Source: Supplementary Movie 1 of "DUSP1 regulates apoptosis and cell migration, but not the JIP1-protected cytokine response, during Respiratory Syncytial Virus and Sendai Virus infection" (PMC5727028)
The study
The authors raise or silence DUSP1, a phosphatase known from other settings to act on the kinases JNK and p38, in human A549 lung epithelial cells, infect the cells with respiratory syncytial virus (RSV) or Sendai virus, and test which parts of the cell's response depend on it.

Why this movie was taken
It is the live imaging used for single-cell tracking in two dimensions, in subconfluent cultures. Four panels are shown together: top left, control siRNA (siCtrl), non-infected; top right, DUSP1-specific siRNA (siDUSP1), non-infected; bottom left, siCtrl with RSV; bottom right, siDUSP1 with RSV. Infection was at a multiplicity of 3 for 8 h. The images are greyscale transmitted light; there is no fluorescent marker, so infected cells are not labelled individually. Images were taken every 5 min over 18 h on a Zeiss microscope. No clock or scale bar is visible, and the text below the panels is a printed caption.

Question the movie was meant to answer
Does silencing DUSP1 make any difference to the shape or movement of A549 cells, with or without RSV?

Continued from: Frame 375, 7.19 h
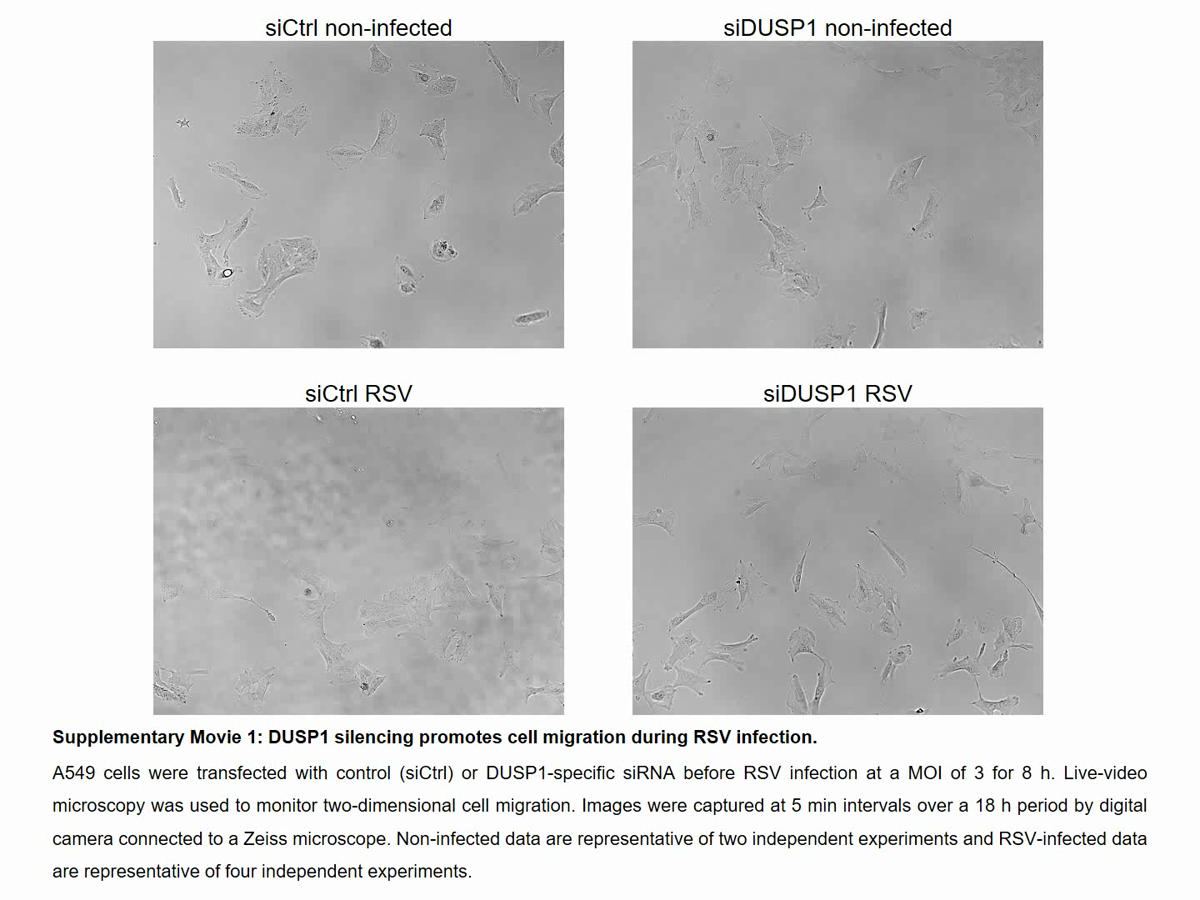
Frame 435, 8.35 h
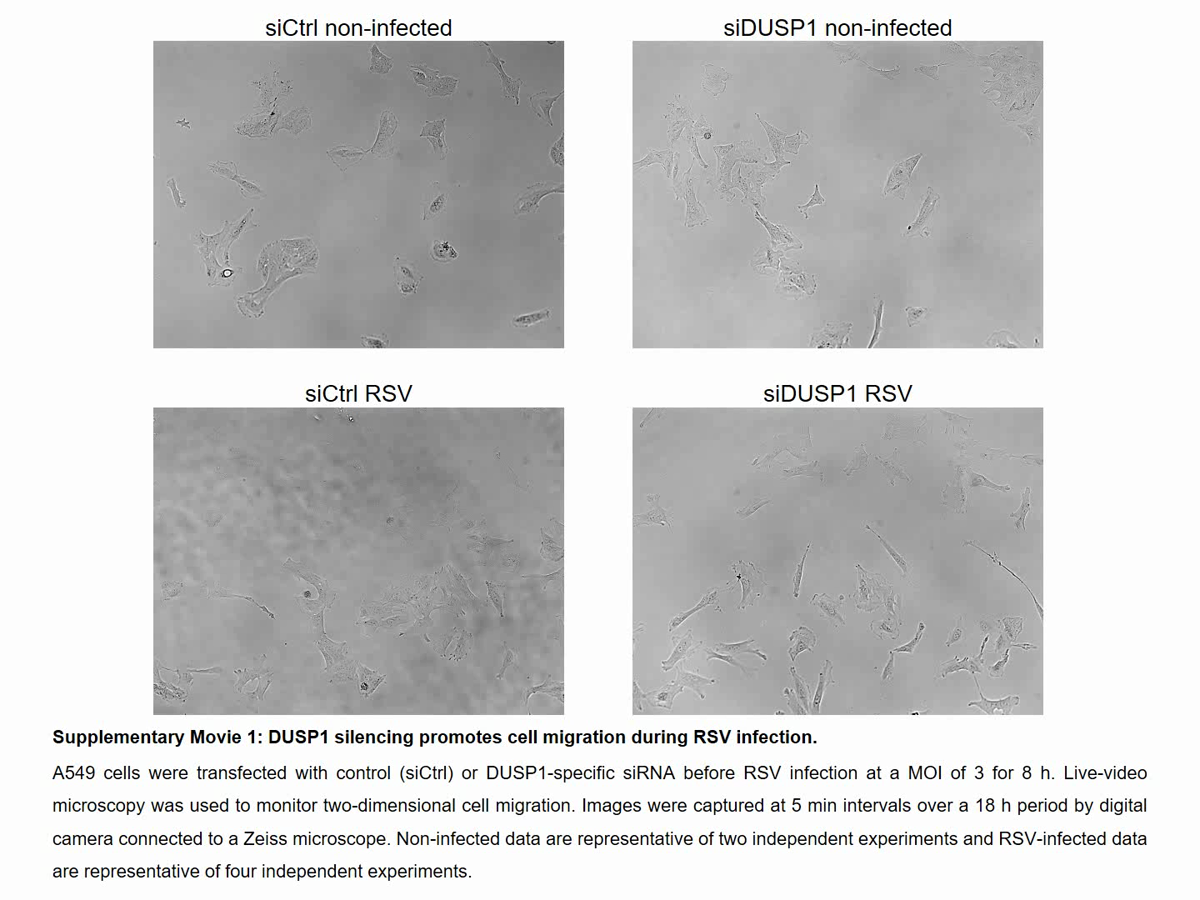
The siDUSP1 RSV cells continue to protrude and contract over these 70 minutes, and one begins to leave its neighbour. Near the lower right, the compact cell stretches upward from about 7.5 h until only a thin end still touches the smaller cell below. Both cells were present before, so this is one cell elongating, not a division; a leading end that advances while the rear stays attached is what the start of crawling looks like. A cell near the bottom centre draws in its trailing process and becomes more compact, as expected if rear adhesions release while myosin contracts, and an angular cell at the right edge narrows. The isolated spindles barely move.

Cells also remodel in the other cultures. In siCtrl RSV, a long, thin cell or process extends sideways from the lower left group into open substrate, so protrusion there does not need DUSP1 silencing. The small branched siDUSP1 non-infected cell becomes more triangular, and the dark, clumped siCtrl cell becomes more compact, perhaps from stress or dying. A long, beaded process at the siDUSP1 RSV edge persists. A DUSP1-dependent migration gain is still not evident by eye.

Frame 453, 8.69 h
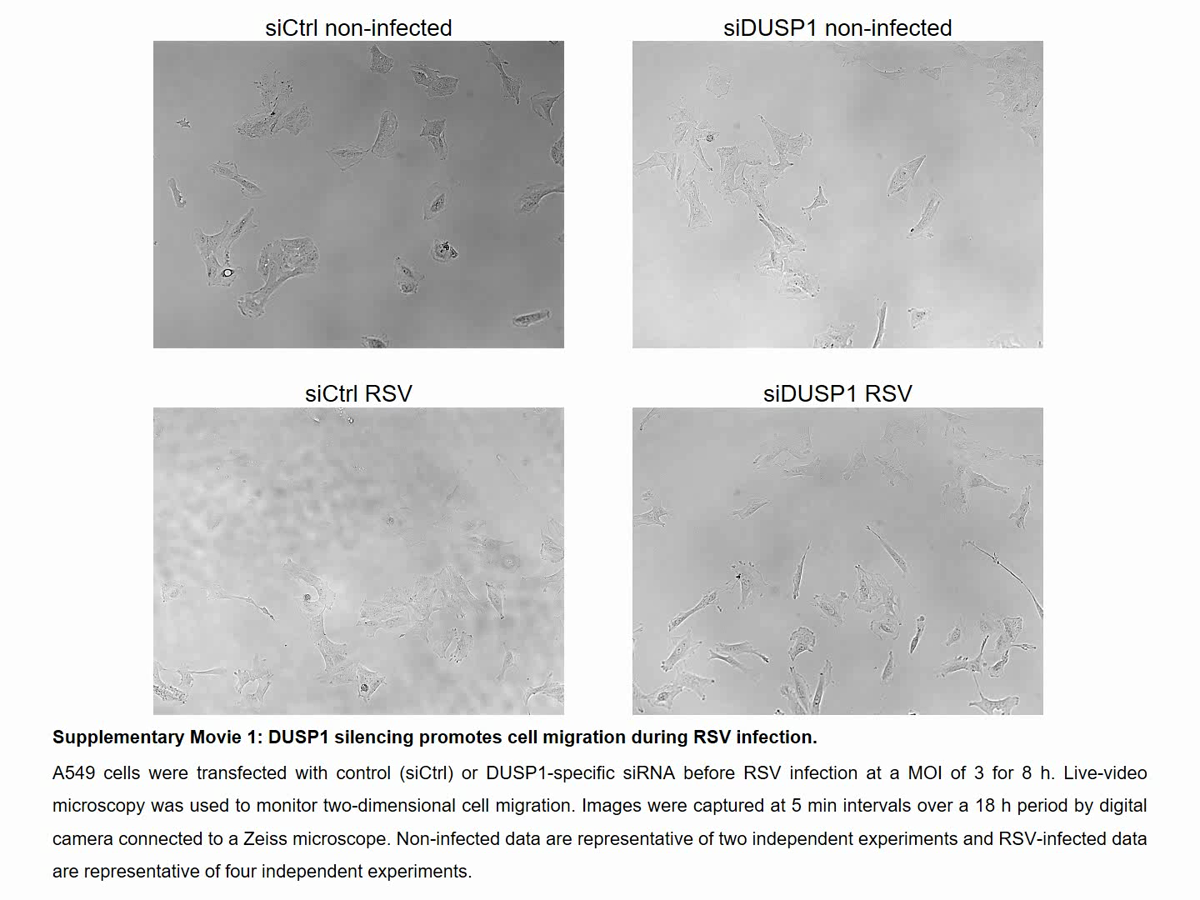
The clearest event over these 20 minutes is a siDUSP1 RSV cell losing its side contact. Left of the crowded lower-right group, a branched cell that reached toward a smaller neighbour becomes a slim upright spindle, and open substrate now separates the two. Its side process has probably detached and been pulled in by actomyosin contraction, a step that can free a cell to crawl, although its body has barely advanced. The nearby crowded cells also rearrange their slender ends and contacts, while the isolated spindles stay put.

In siCtrl RSV, the beaded process and the round profiles on or beside spread cells persist; the brightening there is illumination. One angular siCtrl non-infected cell narrows and extends a lower process, so reshaping needs neither infection nor DUSP1 silencing. The siDUSP1 non-infected cells shift together, again a movement of the field. Contact release in one cell is compatible with greater motility after silencing, but does not establish it.

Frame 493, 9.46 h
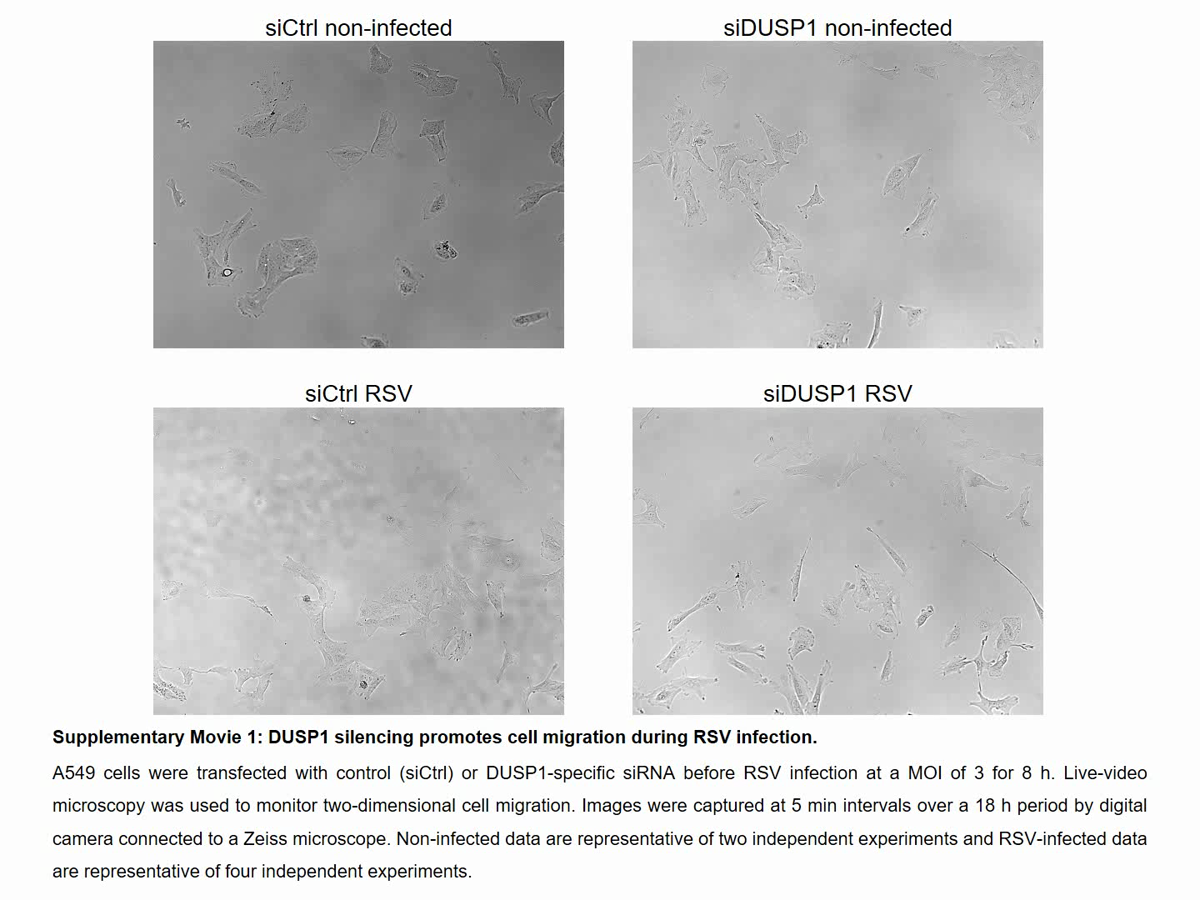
A slender siDUSP1 RSV cell draws in its lower end over these 46 minutes. Left of the crowded lower-right group, it shortens progressively into a compact body near its former upper end, about one compact-cell diameter from where its body began. Rear adhesions probably released while myosin contracted, pulling the body toward the leading end, but rounding before division or partial detachment would look similar at first; respreading, or daughters, would decide. Closer to the centre, an angular cell becomes narrow-waisted as it reaches toward the nearby group, while the isolated spindles hold their places.

Without infection, the round daughter in the far siDUSP1 cluster, a sphere ever since its division near 4.8 h, loses its sharp edge at about 9.1 h and flattens into a granular, slightly elongated cell in the same spot. It is re-attaching about four hours later than its sister, rather than dividing again. In siCtrl, two neighbouring cells near the upper centre lose their thin contact, and the dark, clumped cell shrinks further, favouring dying.

The siCtrl RSV process and round profiles persist. The siDUSP1 RSV culture looks livelier than siCtrl RSV here, but one retracting cell does not establish faster migration.

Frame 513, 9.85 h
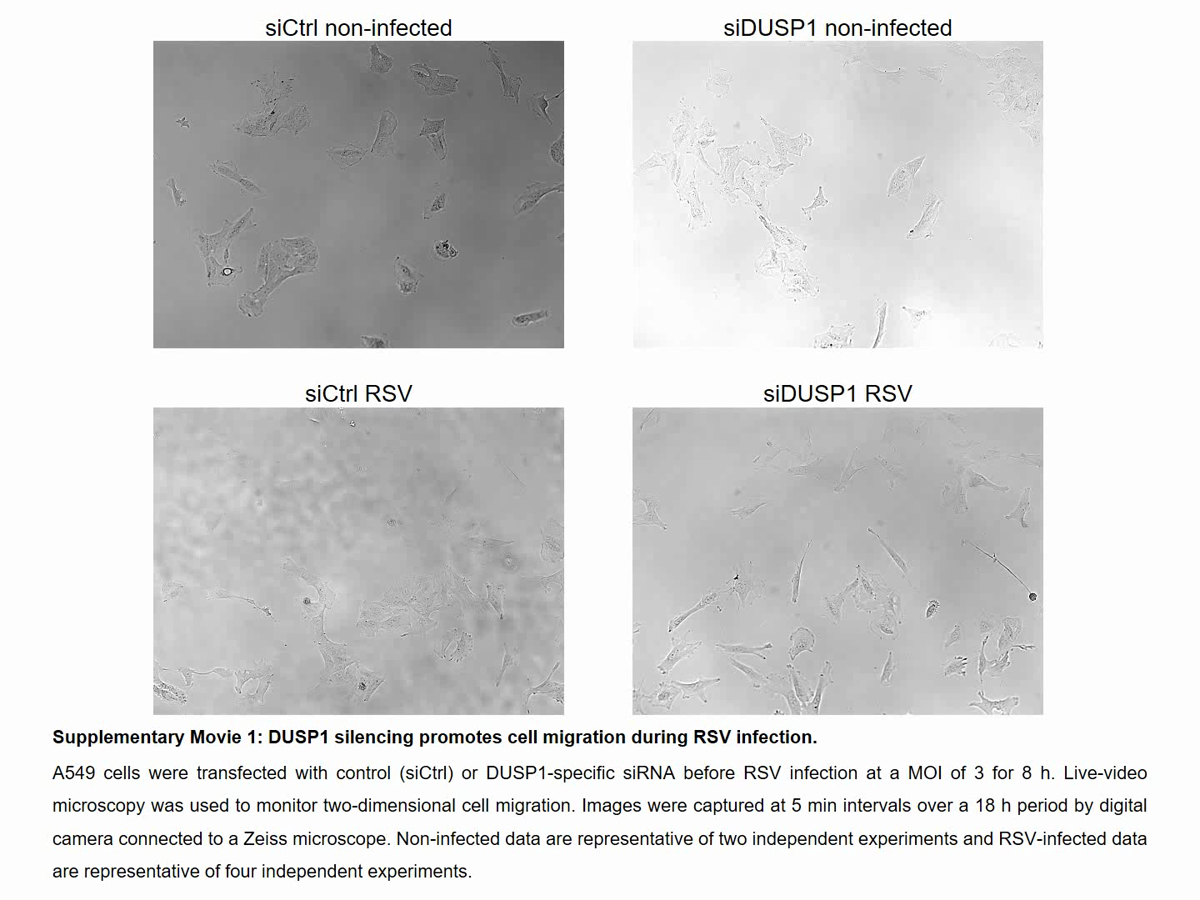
A siDUSP1 RSV cell at the right edge pulls its body into a dark, compact sphere over these 23 minutes, leaving its long process stretched across the substrate. The sphere appears late, within about five to ten minutes, which suggests rapid cortical contraction and loss of body adhesions while the thin process stays anchored. Entry into mitosis would fit, since rounding cells often keep such tethers, but detachment or death would look similar. Respreading as two daughters would decide.

The cell that shortened earlier, left of the crowded lower-right group, stays compact and shifts only slightly; it has neither respread nor shown daughters. Within that group, two cells that were touching draw apart, another local loss of contact.

In siCtrl non-infected, a cell near the upper right edge also becomes more compact, so contraction is not particular to silencing or infection. The siCtrl RSV process and round profiles persist, and siDUSP1 non-infected changes little beyond illumination. Rounding is not migration, so the case for faster movement is not strengthened.

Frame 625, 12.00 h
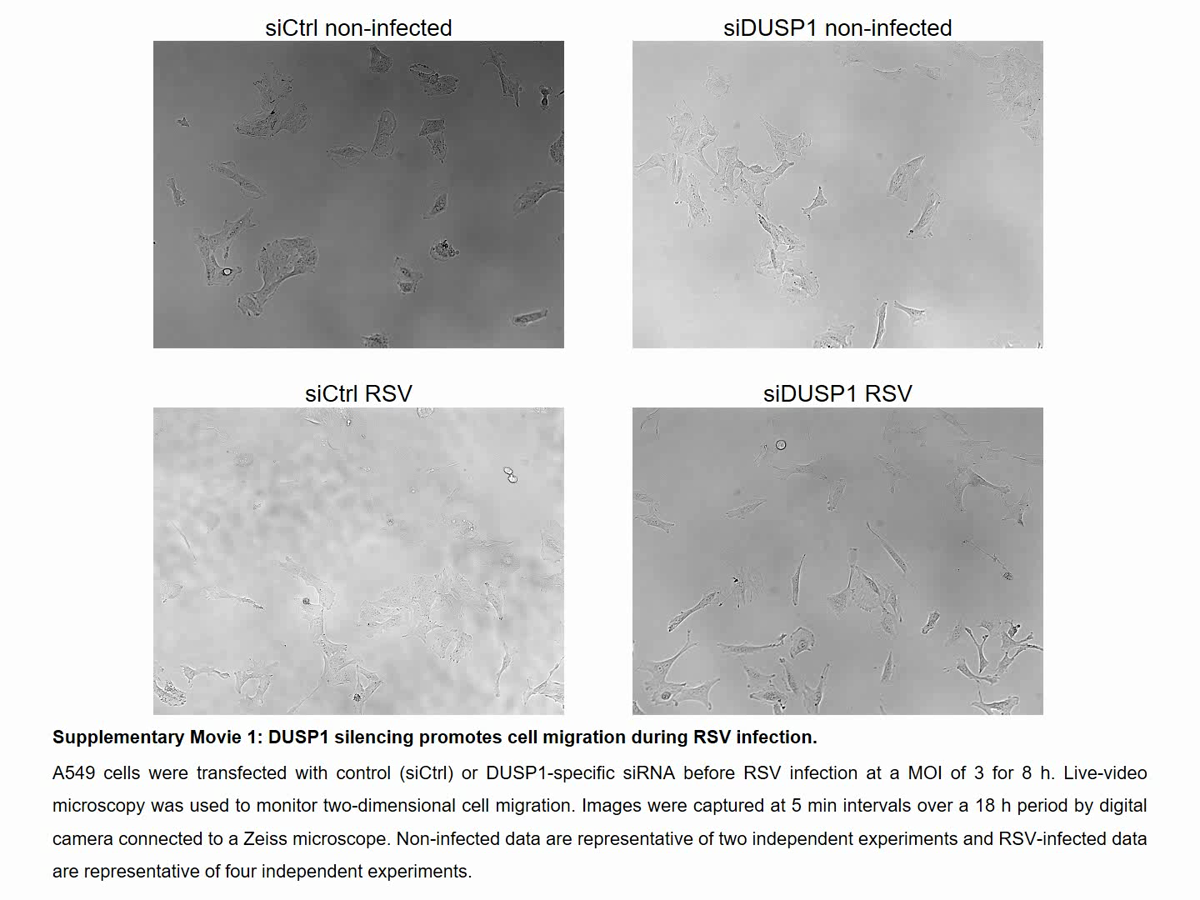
The cells are dividing in three of the cultures, now clearly in an infected one too. In siCtrl RSV, a spindle near the upper right rounds at about 11.2 h, stays a sphere for some 25 minutes and splits into a tight pair, as mitotic rounding and cytokinesis would produce. In the siDUSP1 non-infected cluster, a flat cell retracts to a sphere by 10.8 h, splits at about 11.3 h, and its daughters elongate within half an hour. In siCtrl non-infected, the contracting edge cell also rounds and becomes a doublet by 10.8 h, so that contraction was entry into mitosis.

In siDUSP1 RSV, the sphere at the right edge is drawn along its process for about 30 minutes, then stops, turns granular and never divides. Tension in the tether probably reeled it in, and I now favour detachment or death.

Two siDUSP1 RSV cells crawl. The compact cell beyond the lower-right group advances, turns back and elongates again, and above the centre an upright cell moves about a body length down into open substrate, pulling in its rear. The crowded cells extend branched processes, a cell near the upper edge newly rounds, and the isolated spindles barely travel. Some cells are now moving, but the gain is still unproven.

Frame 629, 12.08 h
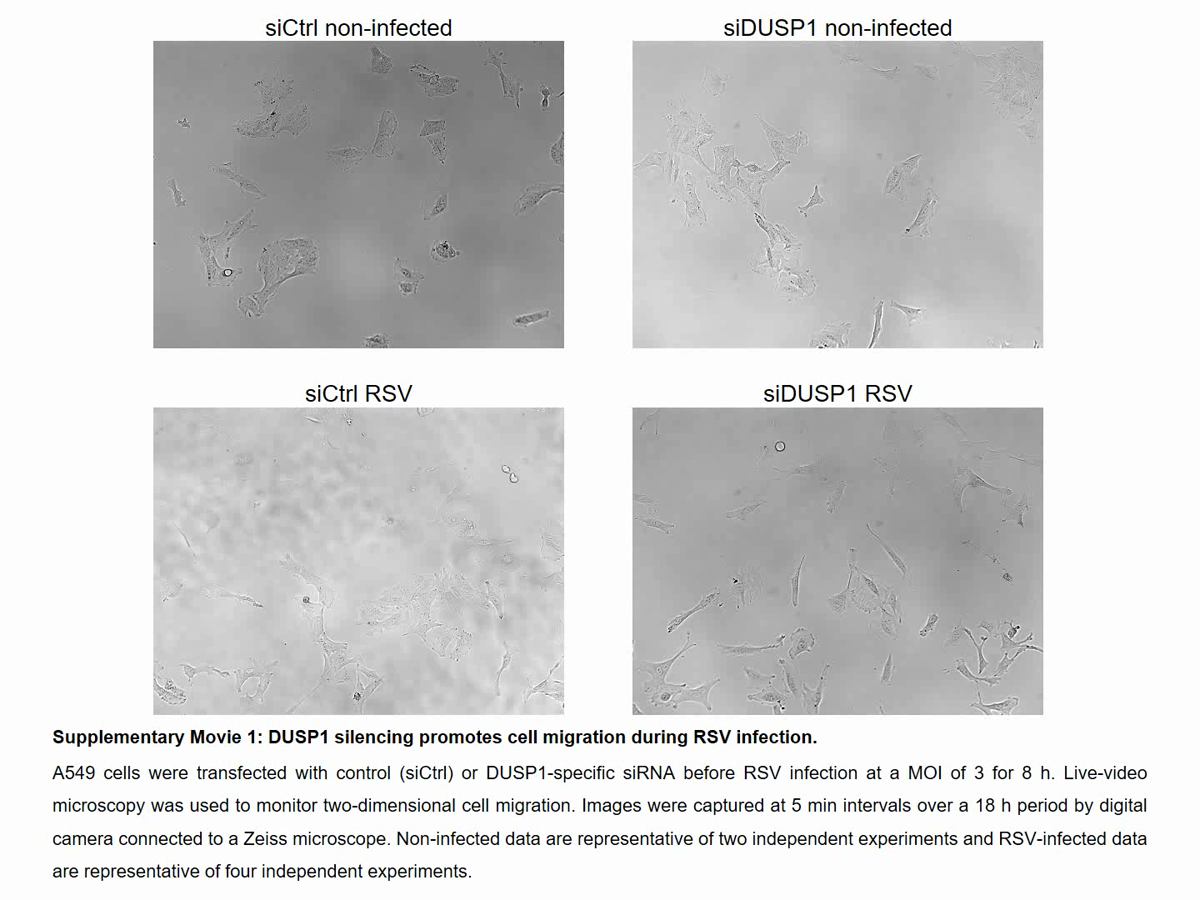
The two new daughters in siCtrl RSV move apart within about five minutes, and a narrow gap now parts what was a tight pair. This supports the division reading: after the actomyosin ring has closed, daughters usually pull away from each other while a thin midbody bridge may still join them, although none can be resolved here. Both are still compact and bright-edged, so they have not yet rebuilt their adhesions. Completing a division shows that exposure to RSV does not block cytokinesis in every cell, but this one may not itself be infected.

In siCtrl non-infected, the doublet at the edge looks a little less rounded, perhaps the start of respreading. The newly rounded siDUSP1 RSV cell near the upper edge stays single, as mitosis would still allow, and the dark sphere at the right stays put. Most other cells hold their places, and the small common shift in siDUSP1 non-infected is the field again, so this interval says nothing about migration.

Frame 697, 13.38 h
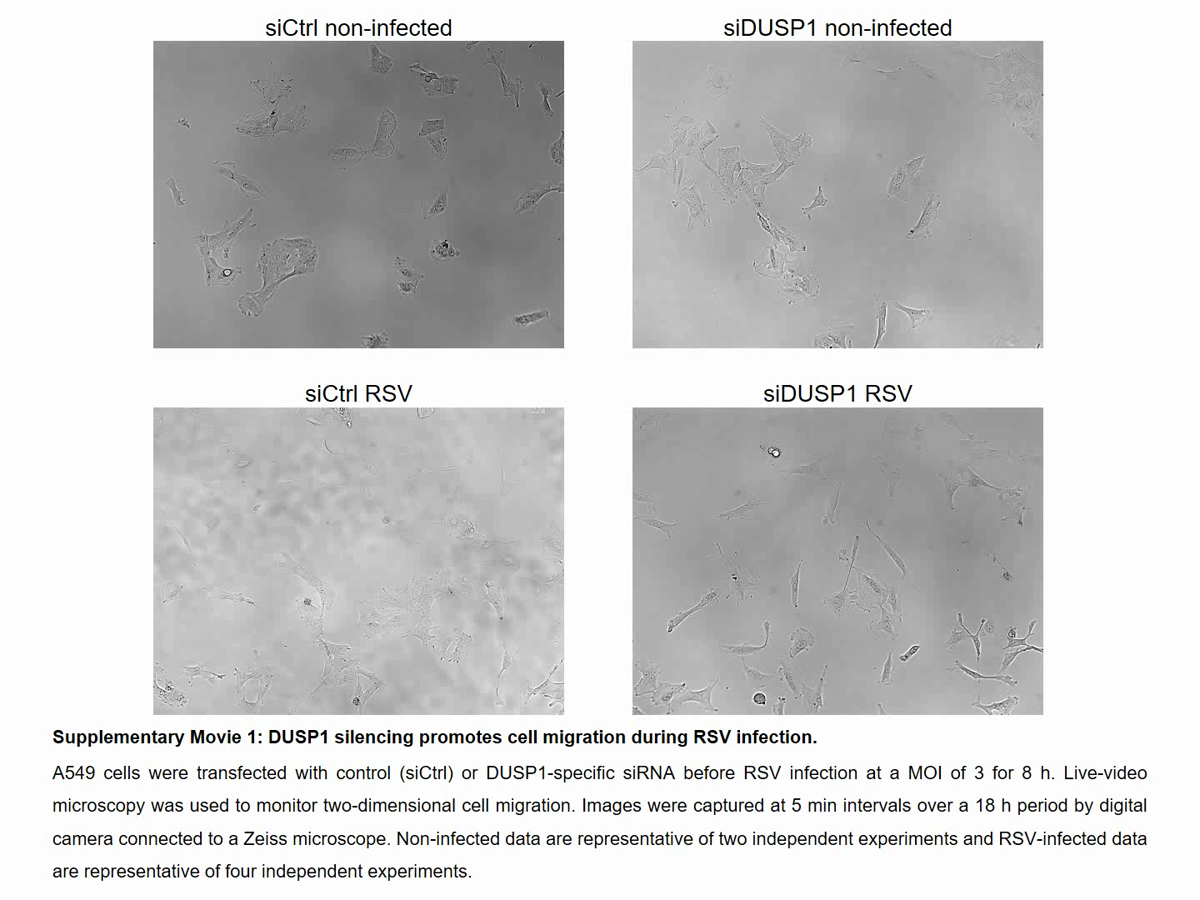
A siDUSP1 RSV cell completes division: the round cell near the upper edge becomes a tight pair by about 12.4 h. The pair is still compact about an hour later, so the daughters have not rebuilt their adhesions. In siCtrl RSV, by contrast, the earlier daughters send out points within 20 minutes and lie flat, side by side, by about 12.7 h, so this exposed pair reattaches quickly. In siCtrl non-infected, the edge doublet elongates, and a cell near the top rounds at about 12.1 h and splits near 12.7 h, leaving one round and one spreading profile.

In siDUSP1 RSV, the cell that had shortened and elongated again crawls about one body length, away from the crowded lower-right group and toward a small isolated spindle. Its neighbours stay put, so this is not a field shift; protrusion in front and release behind are probably cycling. Nearer the centre, one cell sends up a long thin process, and near the bottom an elongated cell contracts to a dark sphere at about 13.2 h, perhaps entering mitosis or detaching. One travelling cell fits greater motility after silencing, but the isolated spindles remain almost stationary.

